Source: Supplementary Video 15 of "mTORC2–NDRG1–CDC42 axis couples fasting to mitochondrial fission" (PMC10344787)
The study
The authors ask how fasting and lipid availability affect mitochondrial shape and respiration, working in mouse liver and cultured cells. They test the roles of the nutrient-responsive kinase complex mTORC2, the protein NDRG1 and the small GTPase CDC42.

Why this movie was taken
It is one of a pair comparing wild-type CDC42 with the Thr17Asn (T17N) mutant, a dominant negative expected to be mostly GDP-bound. This is the mutant. NIH3T3 mouse fibroblasts express mCherry-CDC42 T17N (red); MitoTracker Green labels mitochondria (green). For live imaging, cells were stained for 30 min in serum-free medium, then filmed in phenol red-free medium. Single confocal planes, 63x objective, one panel. A thin white box marks a region; its purpose is not stated with the movie. The methods give about 27 s per frame for simultaneous two-colour imaging, over 10 min; this file has 15 frames. No clock or scale bar is visible in the frames supplied.

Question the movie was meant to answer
When mutant CDC42 signal meets mitochondria, how long does the contact last, and do those mitochondria divide or not?

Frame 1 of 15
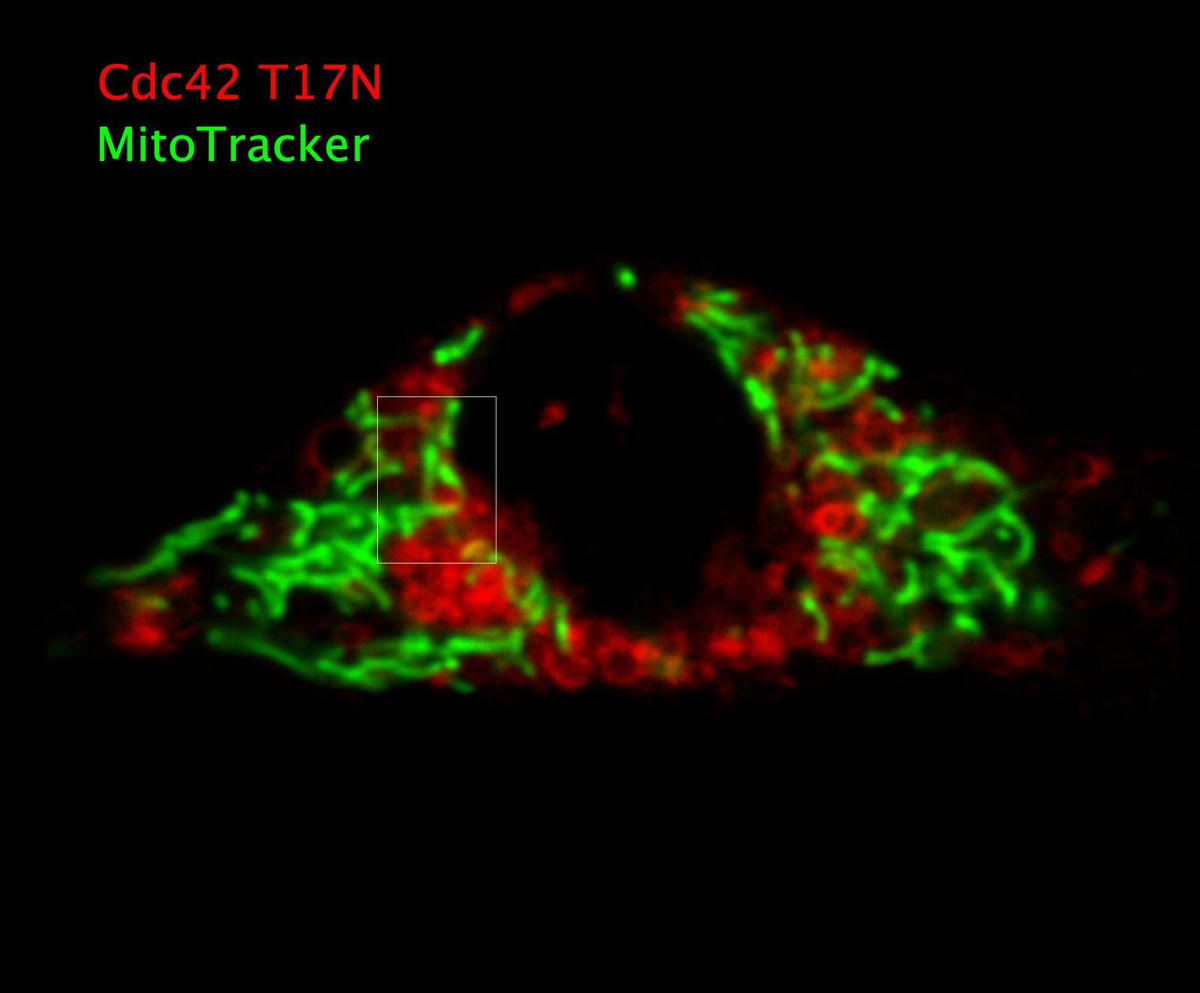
This NIH3T3 fibroblast carries a mitochondrial network wrapped around its nucleus, the large space that excludes MitoTracker. Mitochondria constantly fuse and divide. In division, known from other work, ER and actin help constrict the tubule before the dynamin-like GTPase DRP1 cuts it. CDC42 normally cycles between a GDP-bound off state and a GTP-bound on state that engages effectors, including regulators of actin, at the plasma membrane, Golgi and endosomes. T17N binds nucleotide poorly and ties up the exchange factors that activate CDC42, so it should also dampen the cell's own CDC42. The experiment asks whether mitochondria touched by this mutant stay in contact, and whether they then divide.

At the start, the mutant is clearly on membranes: it outlines hollow vesicles, probably endosomes or other vacuoles, and fills a dense patch beside the nucleus that could be Golgi or clustered vesicles. Inactivity has therefore not kept it off organelles, although overexpression may exaggerate this. Many mitochondria are elongated, some curving around rounded compartments, while short pieces may be separate organelles or tubules leaving the confocal plane. Mutant-bearing membranes already abut mitochondria within and outside the boxed region, but proximity at this resolution does not prove tethering, and one frame cannot show contact duration or division.

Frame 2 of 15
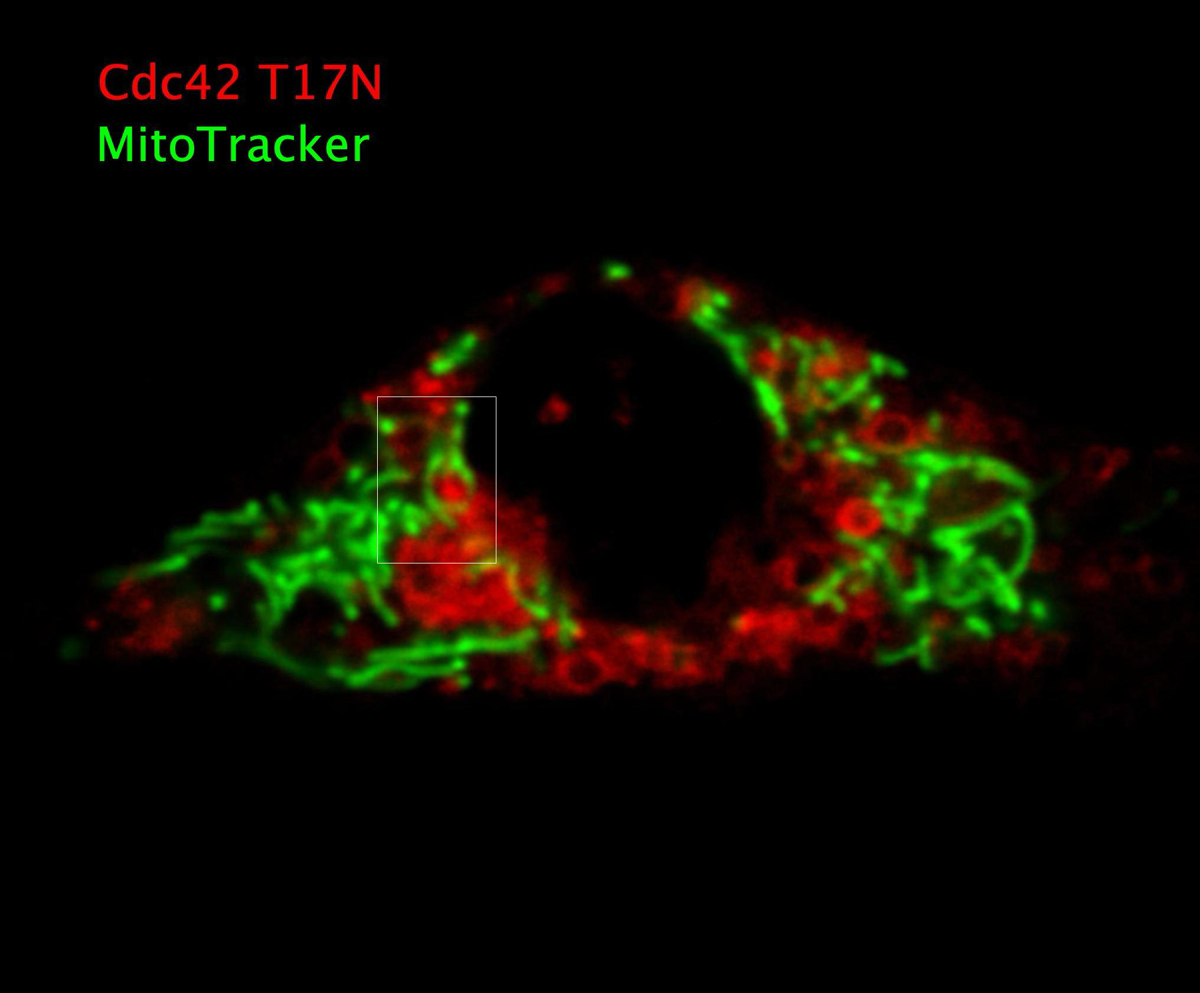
Over roughly 27 seconds the mutant-bearing compartments and mitochondria are shifting past each other, while at least some of their close appositions survive. In the boxed region, a T17N-positive vesicle is still against the mitochondrion beside the nucleus, which now appears to fork or curl around it. That could mean true tethering, or simply a flexible tubule draped over a bulky neighbour. No clean cut is visible there.

On the opposite side of the nucleus, a bright T17N-ringed vesicle moves outward toward a mitochondrial cluster and rounds up, probably carried by motors or pushed by its crowded surroundings. The long mitochondria arching around large compartments nearby keep their shape and continuity, whereas shorter pieces rearrange. On the boxed side, mitochondria now bow around a dark round space, probably a vacuole entering the plane. Because tubules also slip in and out of a single confocal plane, I would not score any new gap as division yet.

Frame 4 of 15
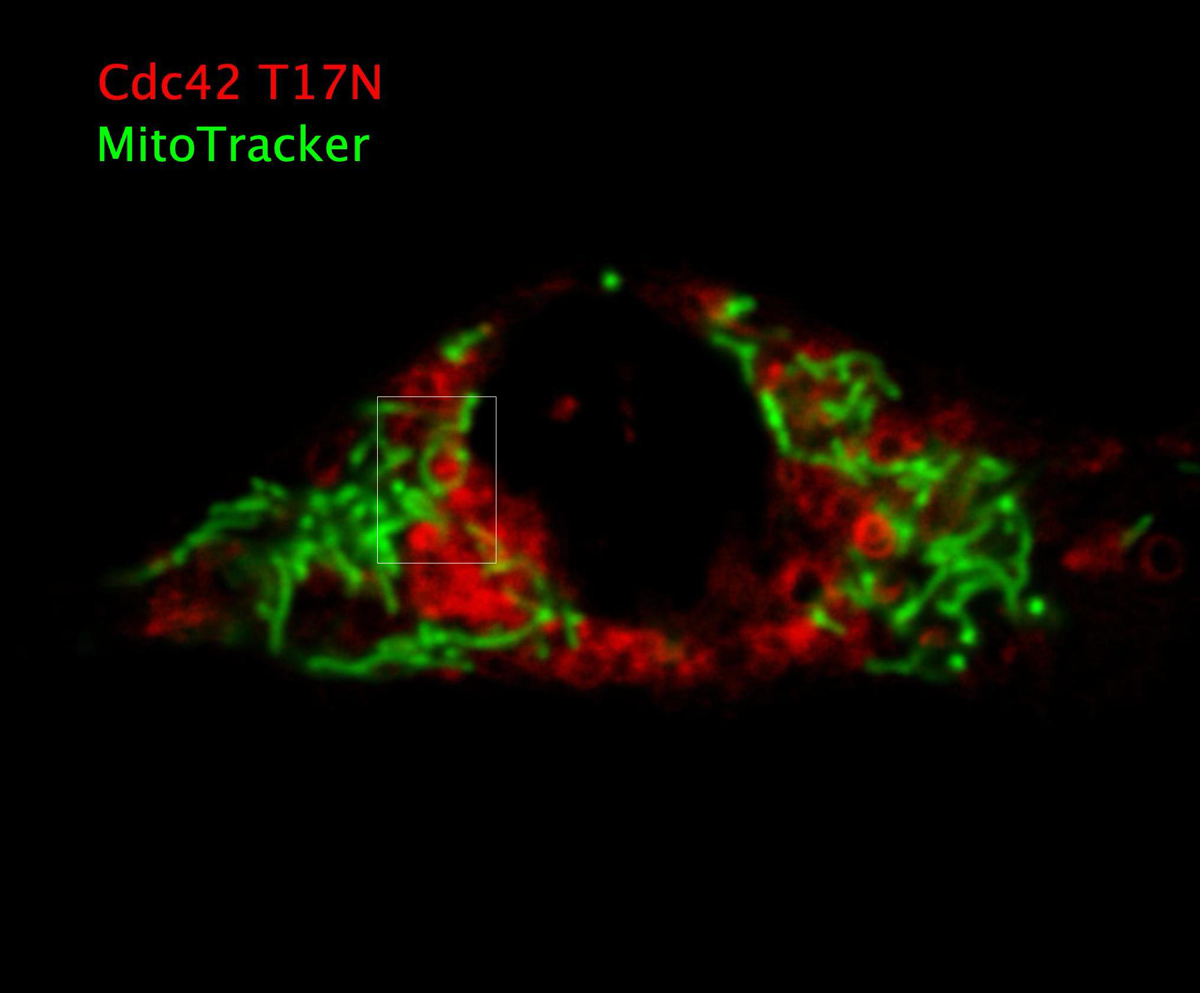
The boxed T17N-mitochondrion contact has now lasted four frames, about 81 seconds, without a clear cut at the contact site. The mutant-bearing vesicle moves a little along the nuclear edge yet still sits in the mitochondrial curl, which has closed into a complete ring around it. Just below, since the previous frame, a second T17N-positive compartment has stood out from the dense patch with a mitochondrion arching over it. On the far side, the bright vesicle keeps its place against the mitochondrial cluster while the tubules beside it rearrange. Moving together fits tethering, but crowding could also hold them side by side.

The network is still remodelling. The tubule along the nucleus now looks continuous with one running outward, which could be fusion, end-to-end overlap or a segment entering the plane. Further out, the compartment framed by arched mitochondria narrows in this plane, and the arches bend and spread into long fingers. Round mitochondrial profiles at that edge could be fragments or tubules seen end-on, so I would not count them as divisions.

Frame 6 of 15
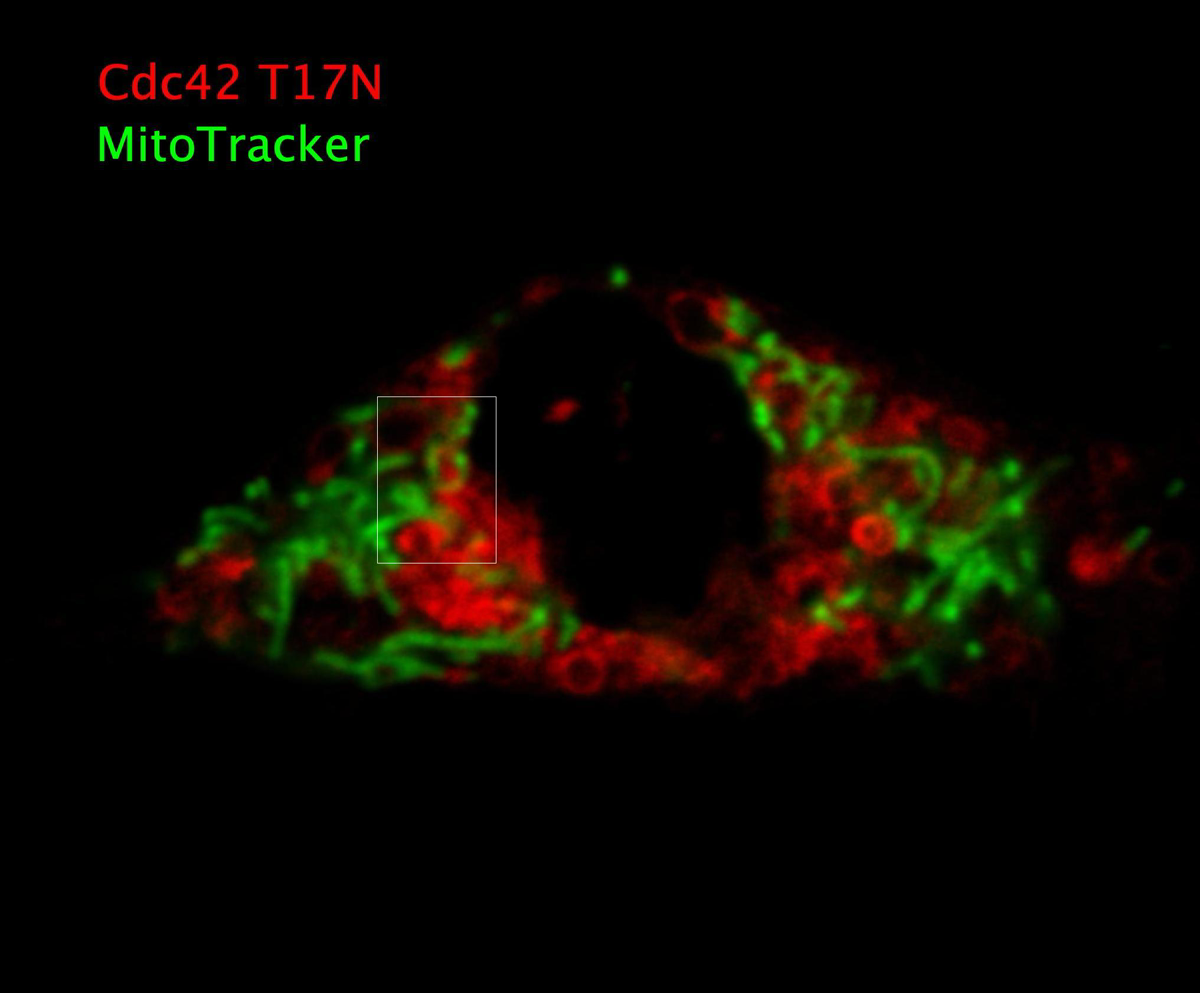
The boxed T17N contact has now outlasted about two minutes since the first frame. Its mitochondrial curl opened on one side in the frame between and now looks joined there again, a reminder that a tubule can leave this thin plane and return. The mutant signal inside fades, so the vesicle may be shrinking, losing protein or slipping out of plane. Below it, the second compartment opens into a clear ring beneath an unbroken mitochondrial arch. The tubule along the nucleus looks beaded, but I see no definite cut at either contact.

Across the nucleus, the bright vesicle holds its mitochondrial neighbour while a nearby tubule bends into a hook around T17N-positive membranes. That tubule has parted from the one along the nucleus, so their earlier continuity was not lasting fusion; overlap, brief fusion or a real division away from the bright vesicle all fit. The outer mitochondrial arches disappear, which suggests a changing focal plane more than fragmentation. At the opposite end of the cell, a diffuse T17N-rich cluster shifts toward the nucleus as the mitochondrial tip draws in, so some of that change may be true inward movement, perhaps retraction or motor transport. A hollow T17N-lined compartment expands near the nuclear shoulder, perhaps a swelling vacuole or one entering the plane.

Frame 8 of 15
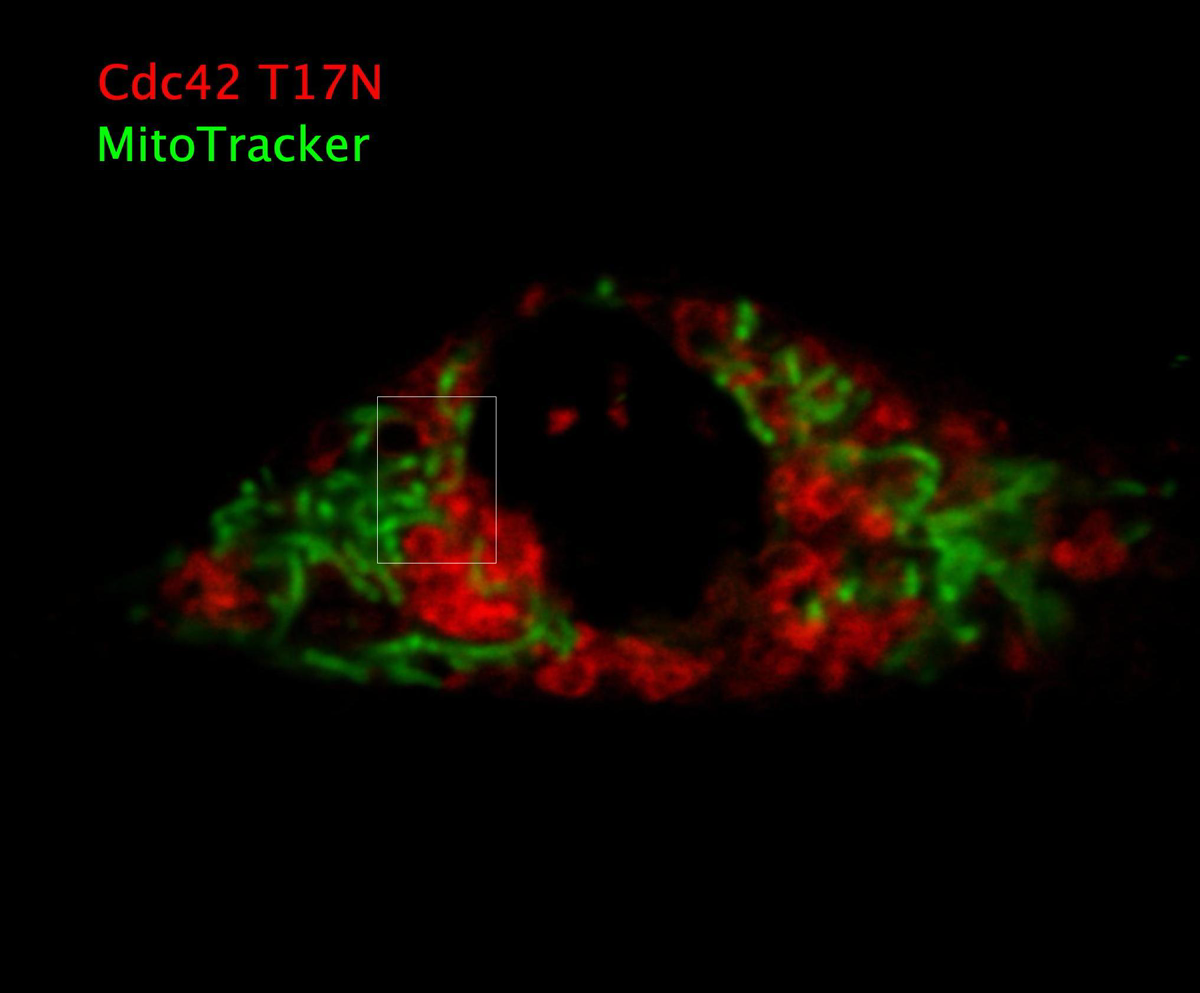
The mitochondrial curl around the upper boxed T17N vesicle comes apart: over about 54 seconds one arm becomes a separate short rod beside a J-shaped hook. This is a candidate division directly at a mutant contact. It is not secure, because the same arm seemed to separate and rejoin two frames earlier. The mutant signal in the hook is now faint, so the original vesicle is hard to follow after about three minutes. The lower compartment still sits under a continuous mitochondrial arch.

Across the nucleus, the hooked tubule straightens and drives its free end down beside the bright vesicle, staying continuous for about 54 seconds. The vesicle itself shrinks from a ring to a small spot without leaving its neighbours. It may be losing volume, but a vesicle sliding out of the plane would look the same. The mitochondria beyond it blur into a broad mass, which I read as overlapping, defocused tubules rather than fusion, while a thin process reaches toward the periphery, probably along microtubules. At the shoulder, a rod lying beside the hollow T17N compartment moves farther from its neighbours. It was already separate in earlier frames, so this is movement rather than division; the compartment also narrows, favouring a plane shift over the swelling I suggested earlier.

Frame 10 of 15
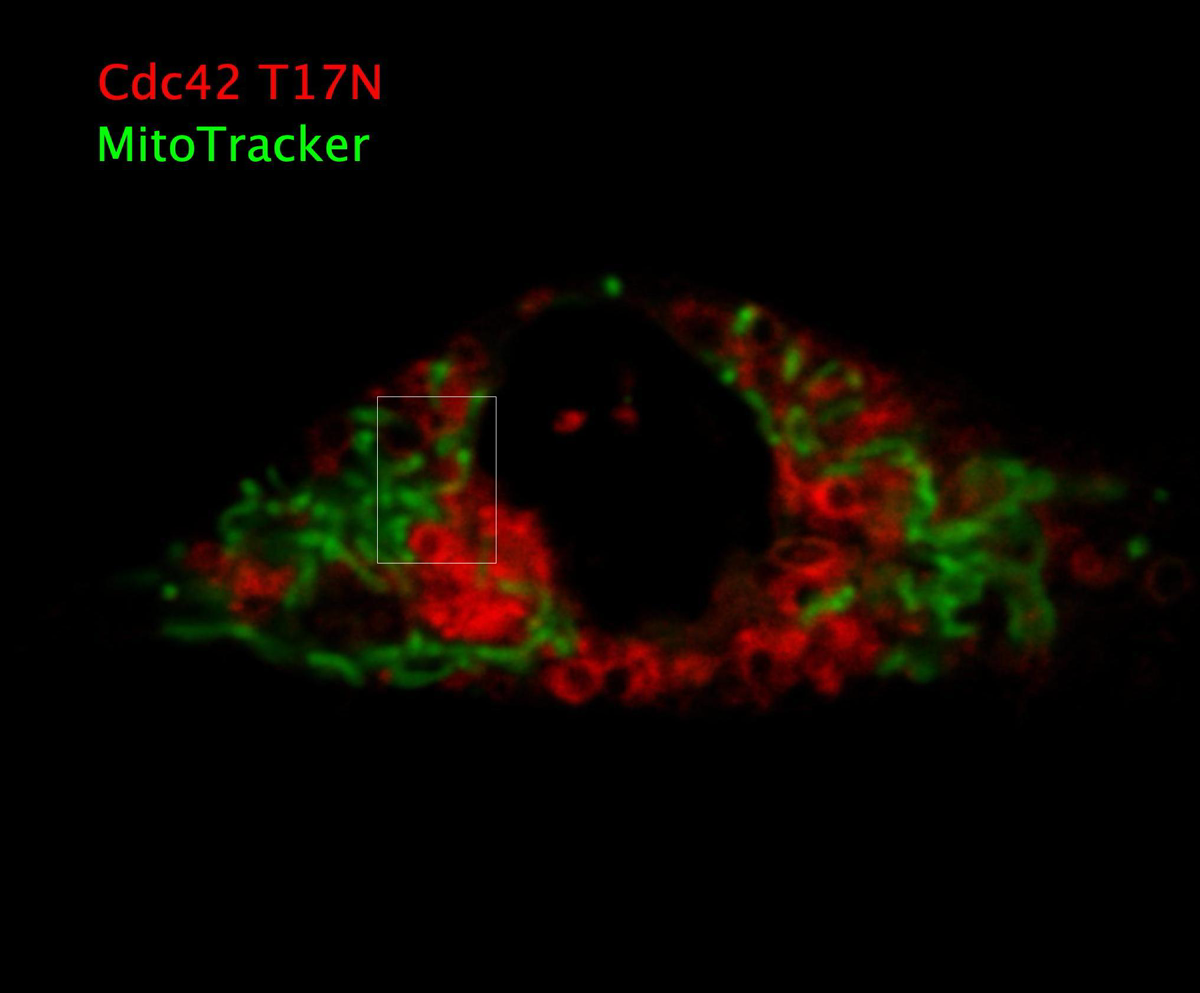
The T17N contact in the boxed region is durable: the lower mutant-ringed compartment, against mitochondria since frame 3, still abuts them about 3.2 minutes later. The mitochondrial arch over it is changing, however. Between the last two frames its near limb swings upright beside the vesicle and a gap opens between that limb and the mitochondria above. This is a candidate division at the contact, though the far limb was already fading, so the arch may have slid out of the plane. Above it, the rod freed from the curl moves up beside the tip of the hook.

Across the nucleus the bright vesicle fades to diffuse signal, so that contact can no longer be followed, yet its neighbouring tubule stays continuous as its bend relaxes. Loss of the vesicle has not visibly led to division. Nearer the nuclear shoulder, a curled mitochondrion opens into two roughly parallel rods with T17N signal between them. This too could be division, but the rods dim as they part, so the curve joining them may have left the plane. A ring-shaped mitochondrion comes into view at the nuclear edge, either a closed loop or a curled tubule seen in section. Lower down, two mitochondrial spots give way to one rod, either by fusion or because a connecting stretch has entered the plane. The broad mitochondrial mass resolves into branching tubules, supporting overlap over wholesale fusion.

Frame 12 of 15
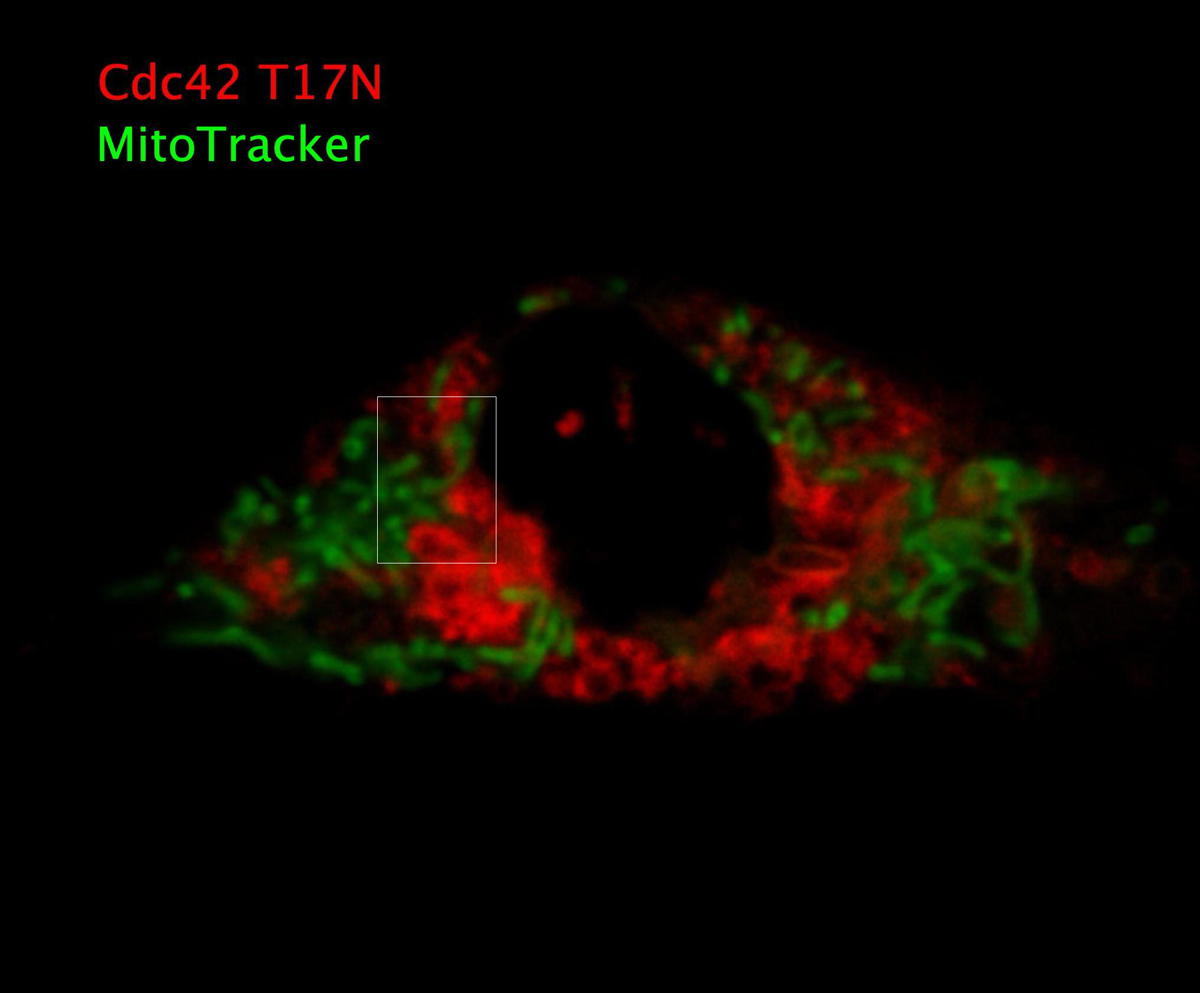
Mitochondria stay pressed against T17N membranes: the lower boxed compartment has kept its contact for about four minutes since frame 3. It stretches from a round ring into an oval while more mutant signal gathers beside it, perhaps through crowding or vesicle docking. The gap in the mitochondrial arch over it persists for these two frames, which keeps division there possible. At the upper contact the change runs the other way: the freed rod now joins the tip of the hook and the tubule along the nucleus in one curve. Either it has fused again or these parts have returned to the plane, so the earlier break was not a lasting separation.

Across the nucleus, a T17N ring beside a mitochondrial rod loses its lumen within about 54 seconds, by collapsing or leaving the plane. Farther out, mitochondria open into loops around spaces, some holding faint T17N signal. A foot of this network becomes a separate rod, a possible division, but the rod then lengthens, so more of it may be entering the plane. The two shoulder rods stay apart, which modestly strengthens the case for division there, and the ring-shaped mitochondrion beside them keeps its open centre. The rod I thought might have fused from two spots becomes two beads again, arguing against lasting fusion; constriction or tilting through the plane would explain it, and I cannot confirm a cut.

